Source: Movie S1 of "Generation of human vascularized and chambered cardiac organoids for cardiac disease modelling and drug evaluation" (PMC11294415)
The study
The authors build cardiac organoids from human induced pluripotent stem cells (hiPSCs). hiPSC aggregates are first directed towards a vascular fate with CHIR99021, then BMP4, FGF2 and VEGFA. Each resulting sphere is then put in one well of an ultra-low attachment 96-well plate with 100,000 cardiomyocytes differentiated separately from hiPSCs, and cultured with serum, FGF2 and VEGFA. The authors examine the structure, cell types and function of the organoids, and their use in injury and drug tests.

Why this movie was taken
It is part of the basic description of the organoids. It shows one organoid at day 15 from the start of hiPSC differentiation, about 5 days after the cardiomyocytes were added. No injury or drug treatment is mentioned. It is a single transmitted-light view (apparently brightfield) with no fluorescent marker; the large dark body is the organoid. No clock or scale bar is visible in the frames supplied, and the frame interval is not stated.

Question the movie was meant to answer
What, if anything, does the organoid do over time at this stage, and where and how regularly?

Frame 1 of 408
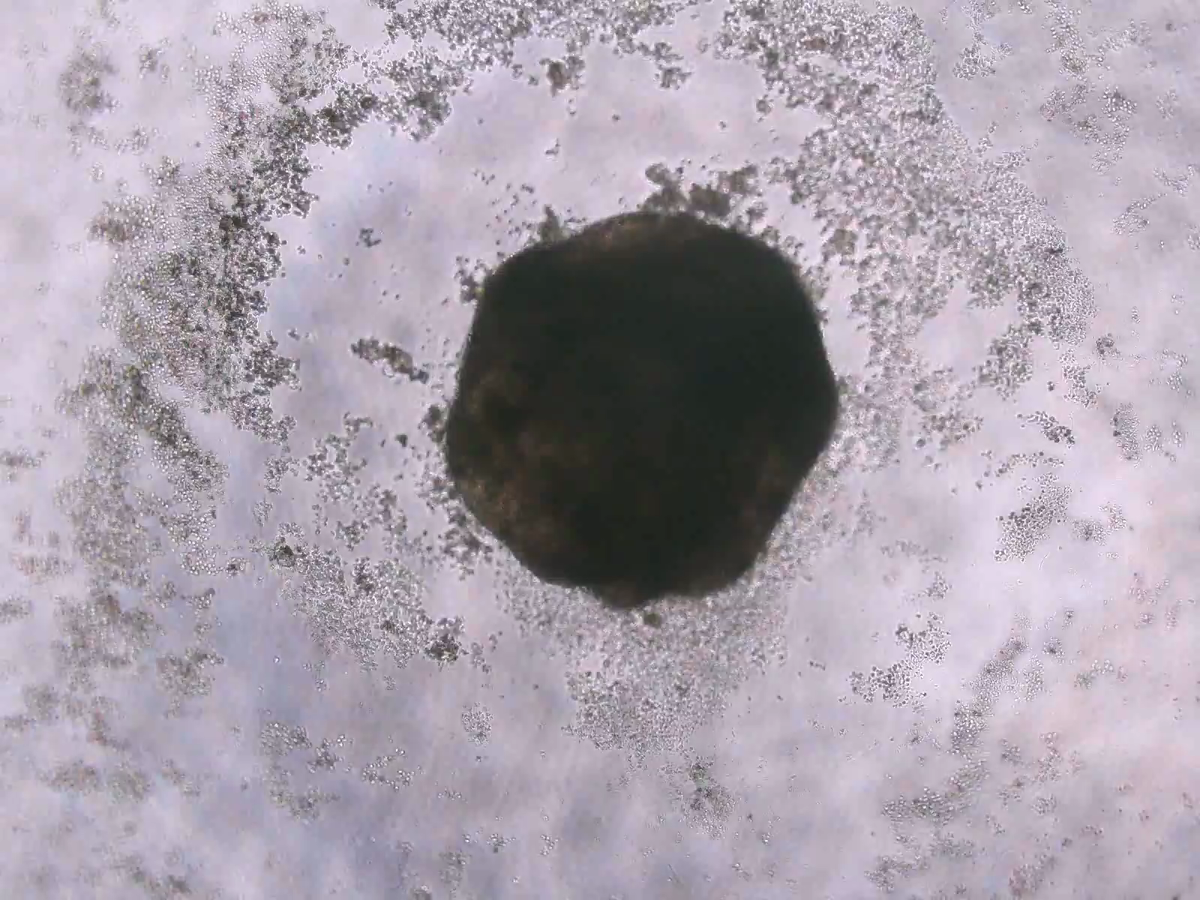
The organoid is a compact human tissue in which two separately made populations have been brought together: a sphere of vascular-directed cells and the 100,000 cardiomyocytes added about five days earlier. In the usual design, cardiomyocytes adhere through cadherins and couple through gap junctions. A spontaneously depolarising group, common among immature hiPSC-cardiomyocytes, can then drive the rest: calcium enters through L-type channels, triggers further release from the sarcoplasmic reticulum, and sarcomeres shorten. The movie tests whether this has happened here, since a coupled tissue should pull inward as one at a regular rhythm, while poorly coupled patches would twitch independently.

At this moment the cells have consolidated into a single rounded, slightly faceted mass with a sharp border, so cohesion has outlasted the mixing step. The tissue is thick and dense enough to block most of the light, with only some thinner or looser regions near the margin transmitting it; this opacity hides where the cardiomyocytes lie and whether the core is alive. Many single cells and small clumps lie around it, probably added cardiomyocytes that never incorporated, plus dead or shed cells. They also offer a passive reference for motion. One still frame cannot show whether the organoid is relaxed, contracted or quiescent.

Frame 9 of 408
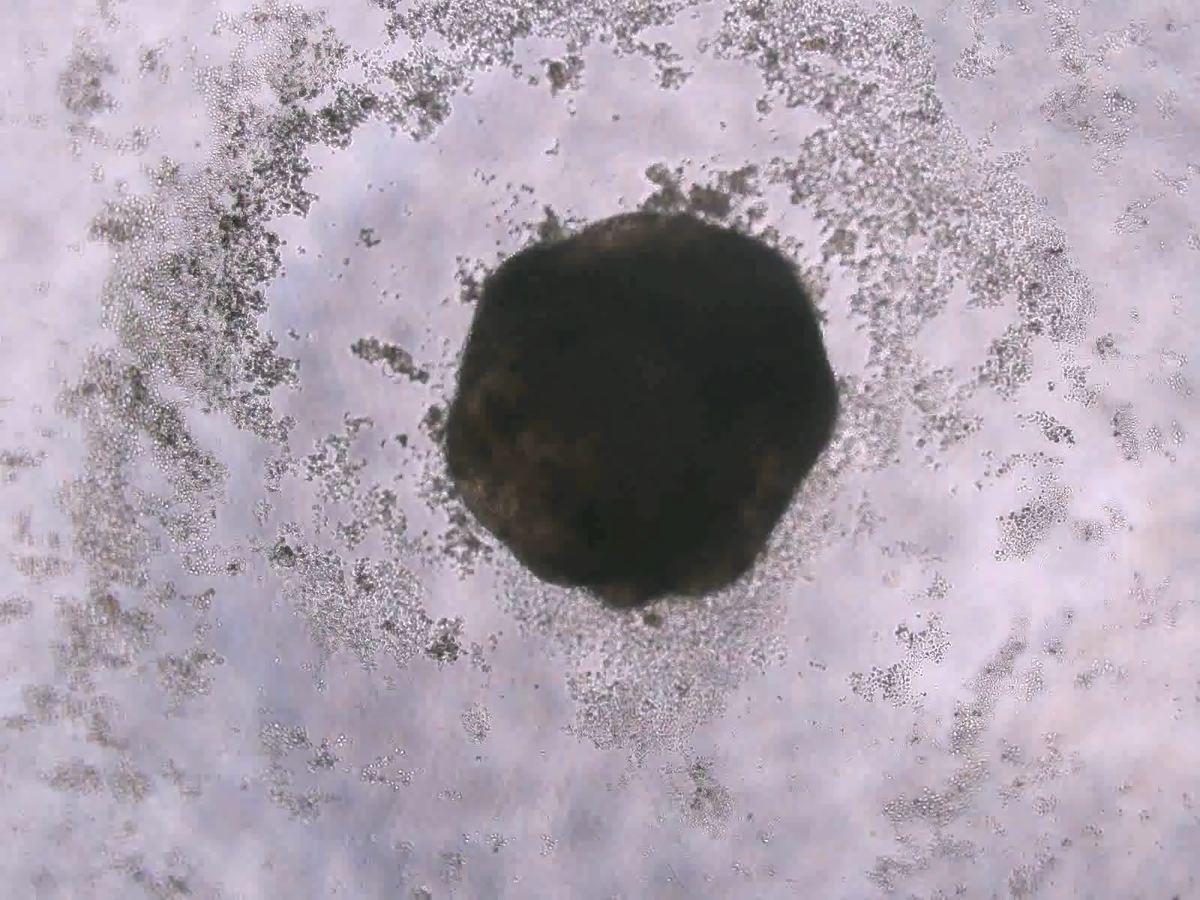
The organoid stays mechanically quiet over this short stretch: its border keeps the same position and faceted outline from the first frame to this one, and the loose cells touching it are not tugged inward. The cardiomyocytes therefore produce no shortening large enough to move the tissue edge here. The faint change in mottling within the thinner marginal tissue comes without any border movement and is probably video compression, so I would not read it as a local twitch.

Such stillness fits a beating tissue between contractions, when calcium has been pumped back into the sarcoplasmic reticulum and the pacemaking cells are drifting towards threshold. It fits equally well a quiescent organoid, or small contractions hidden in the opaque interior. With the frame interval unknown, eight frames may span only a fraction of a cycle, so this outline serves for now as the resting reference, provisionally.

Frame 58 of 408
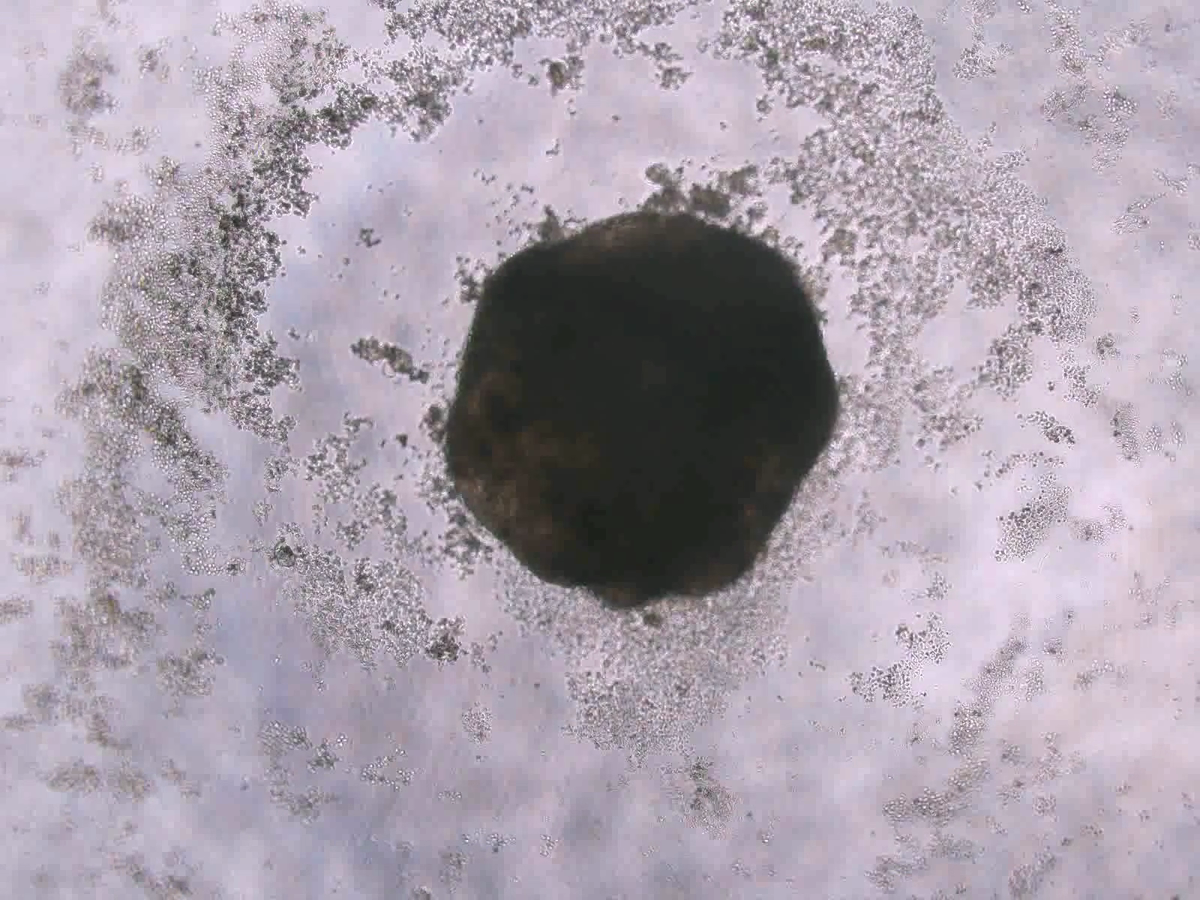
The organoid contracts once in this stretch and relaxes again, so its cardiomyocytes are active. From about frame 19 the edge carrying the blunt bulge is pulled inward, by roughly one percent of the tissue diameter at its peak near frame 24. The steep flank beside the angular corner and the flank facing the elongated loose clump also draw in, by about half as much or less, while the clump-bearing edge opposite the bulge is pushed slightly outward. The loose cells beyond the tissue stay still, so this is the organoid's own movement and not a jolt of the plate.

A fast pull followed by a slower return is the time course expected of a cardiac twitch: calcium enters and is released, sarcomeres shorten, then calcium is pumped back and cross-bridges detach. The bulged edge is half relaxed by about frame 29 and then creeps back over another ten to twenty frames to the outline seen at the start. That outline is therefore the diastolic shape. The silhouette shrinks by only about half a percent, so the contraction is weak or unevenly distributed, as immature cardiomyocytes pulling against non-contractile tissue could produce. One beat does not yet give a rhythm.

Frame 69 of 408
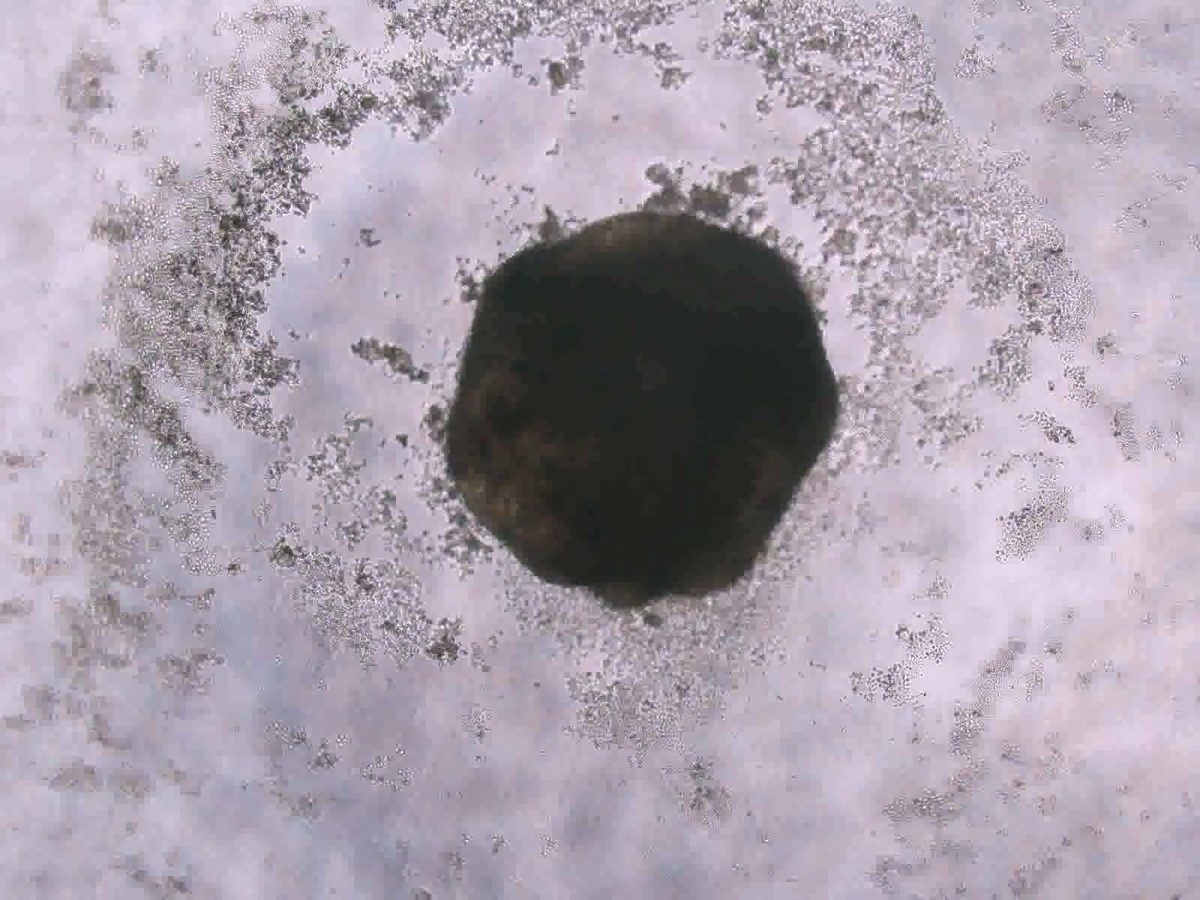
The organoid rests in diastole for almost this whole interval and begins a second contraction at its very end. From frame 58 to 68 its facets, the bulge and the attached clumps keep their positions, so cytosolic calcium is presumably low and most cross-bridges detached. At frame 69 the bulged edge and the flank beside the angular corner have just started to move inward together.

The first contraction began near frame 19, so the pause between onsets is about 50 frames, or roughly 1.7 seconds if playback is near 30 frames per second. Spontaneous return after a quiet interval is what automaticity looks like: a group of cells probably drifts to threshold and recruits the others. Video compression updates the edge in steps, so these onsets are good to a few frames only.

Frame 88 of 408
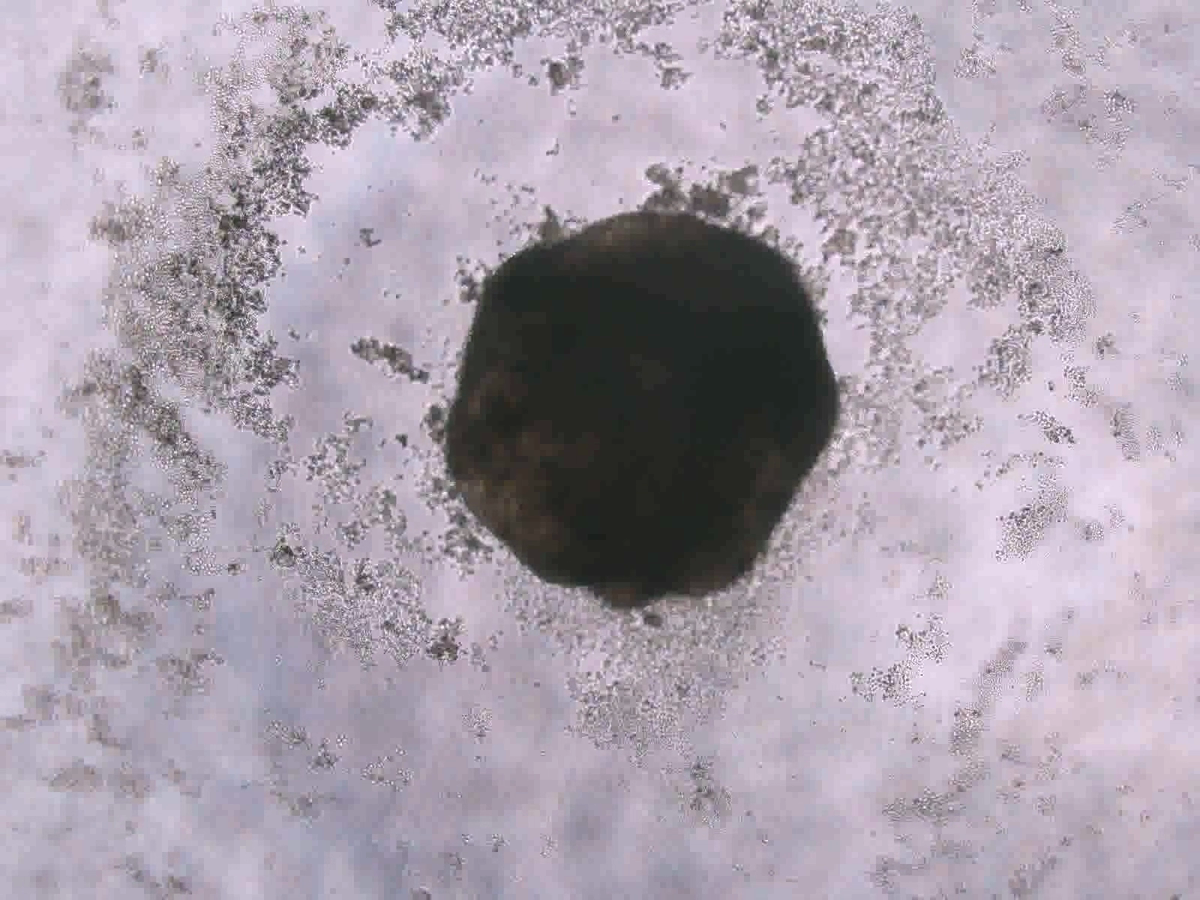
The organoid completes its second beat here. The bulged edge is pulled furthest inward at about frames 74 to 75, again by close to one percent of the tissue diameter, the flank beside the angular corner draws in with it, and the opposite edge again shifts slightly outward. By about frame 79 the bulged edge is half relaxed, and it is still a little inside its resting line at frame 88.

The peak comes about 50 frames after the first, with nearly the same size and the same pattern of moving edges. That repeatability argues that one population of cardiomyocytes is recruited together each time, as gap-junction coupling would allow, and argues against patches twitching on their own. The flank is back at rest several frames before the bulged edge, whose slower tail could reflect slower calcium removal there or just viscoelastic recoil of softer tissue; the movie cannot tell these apart. Changes of tone in the opaque core are compression and carry no information on contraction.

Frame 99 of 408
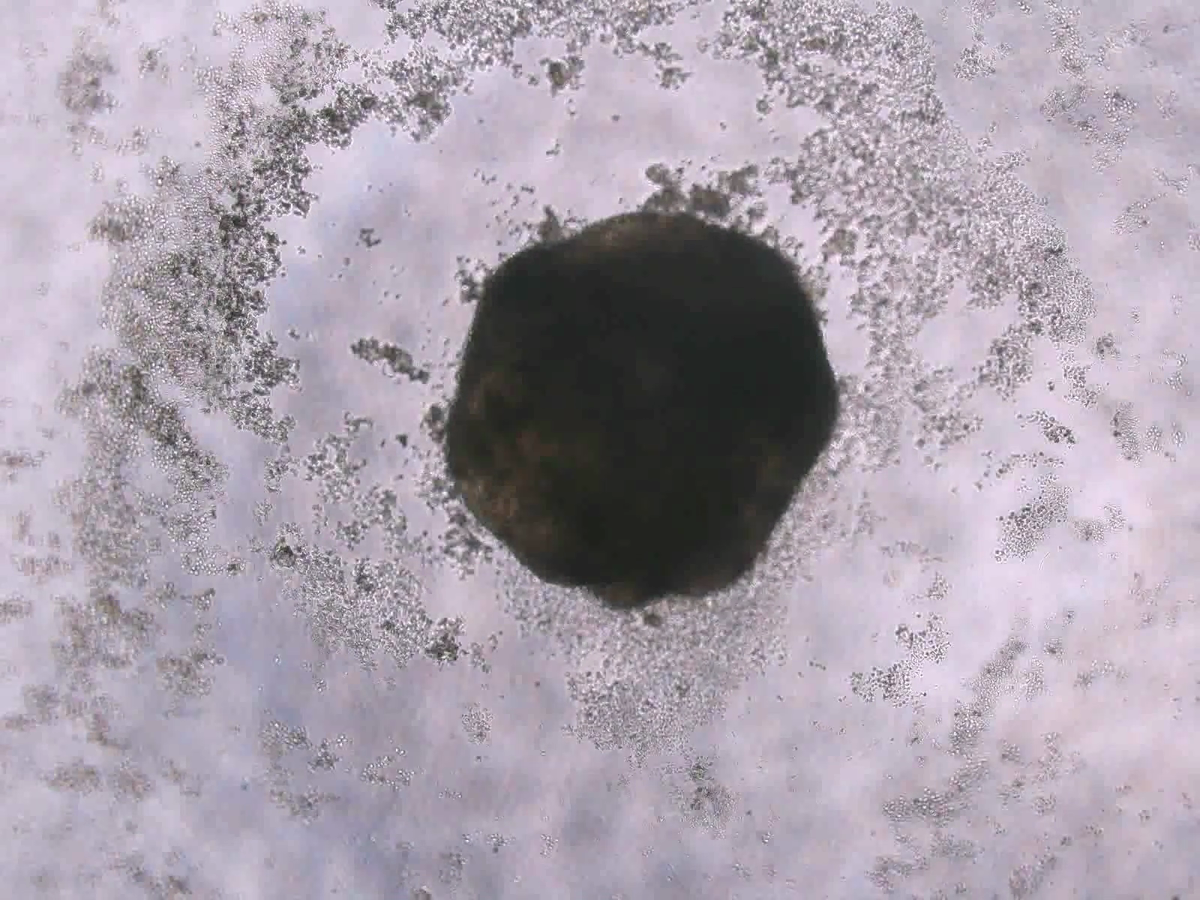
The organoid finishes relaxing from its second beat. The bulged edge, still slightly inside its resting line at frame 88, returns almost all the way by frame 99, while the flank beside the angular corner was already at rest. No new shortening begins.

This slow last part of the return lies well beyond the fast phase of the twitch. In cardiac muscle the fast phase follows calcium reuptake and cross-bridge detachment; the remaining creep is probably passive recoil of the mixed tissue, although slow calcium clearance in immature cells with sparse sarcoplasmic reticulum would look similar. The tissue then enters diastole with the same outline as before, so each beat is fully reversible so far.

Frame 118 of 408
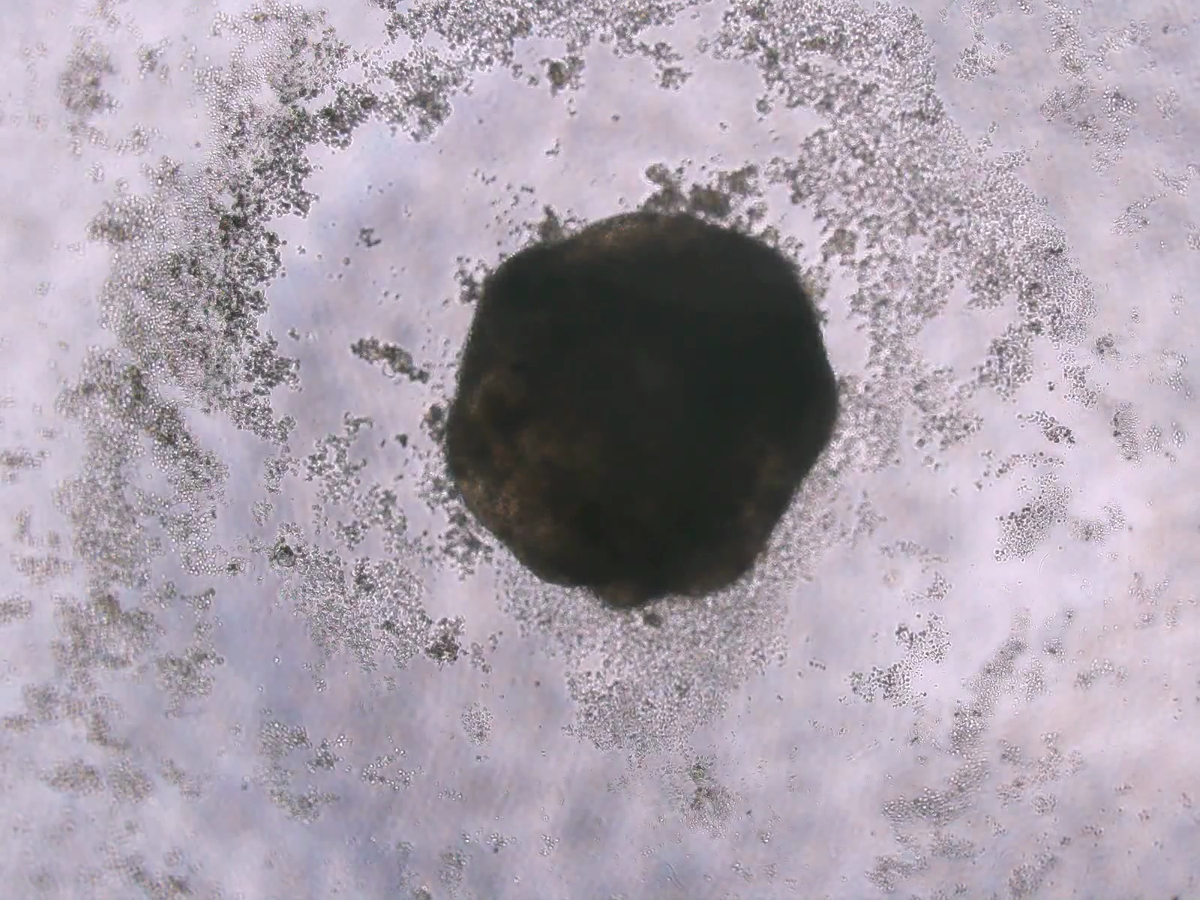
The organoid is in diastole throughout this interval. Its facets, the bulge and the attached clumps keep their resting positions from frame 99 to 118, with none of the concerted inward movement of the bulged edge and neighbouring flank that marked the two earlier beats.

The pause is expected rather than a failure to fire: the earlier peaks were about 50 frames apart, and by frame 118 only some 44 frames have passed since the last. The pacemaking cells are presumably drifting towards threshold while the sarcomeres stay relaxed. If the rhythm holds, the next contraction is due within a few frames. The still outline also shows that any independent twitching by poorly coupled marginal cells is too weak to move the tissue edge between beats.

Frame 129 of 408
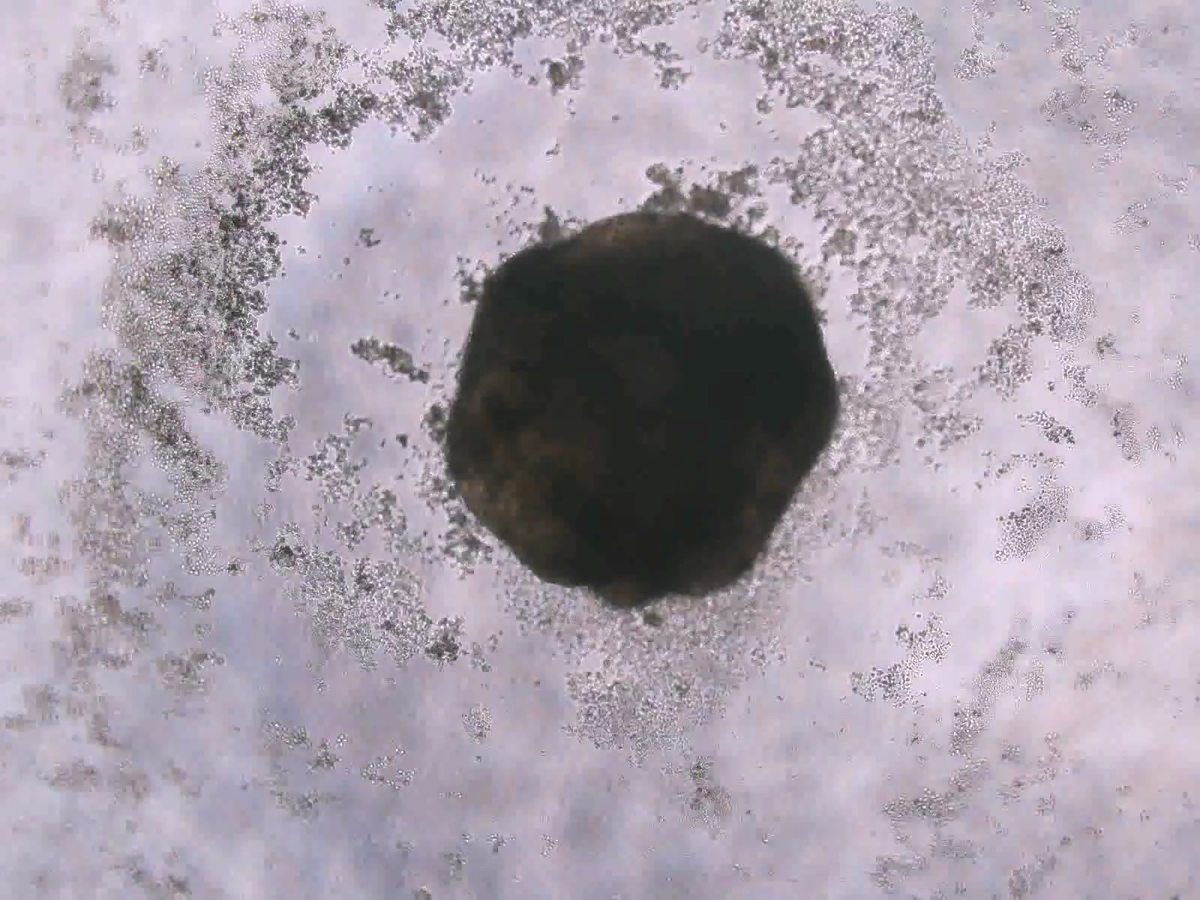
The organoid contracts for a third time. The bulged edge and the flank beside the angular corner start inward at about frame 119, the bulged edge reaches its furthest point near frame 123, about one percent of the tissue diameter in, and it is half relaxed by frame 129. The flank facing the elongated loose clump follows inward slightly, and the edge opposite the bulge again moves a little outward.

The peak comes about 49 frames after the second, which itself came about 50 after the first, so the tissue has a regular rhythm so far: near 0.6 Hz if playback is about 30 frames per second. The same edges move by nearly the same amount each time, as expected if a steady pacemaking group excites a coupled population. The flank peaks about a frame before the bulged edge and relaxes sooner. That may hint at excitation arriving there first, but it is at the limit of what compression allows, and faster relaxing tissue would look alike.

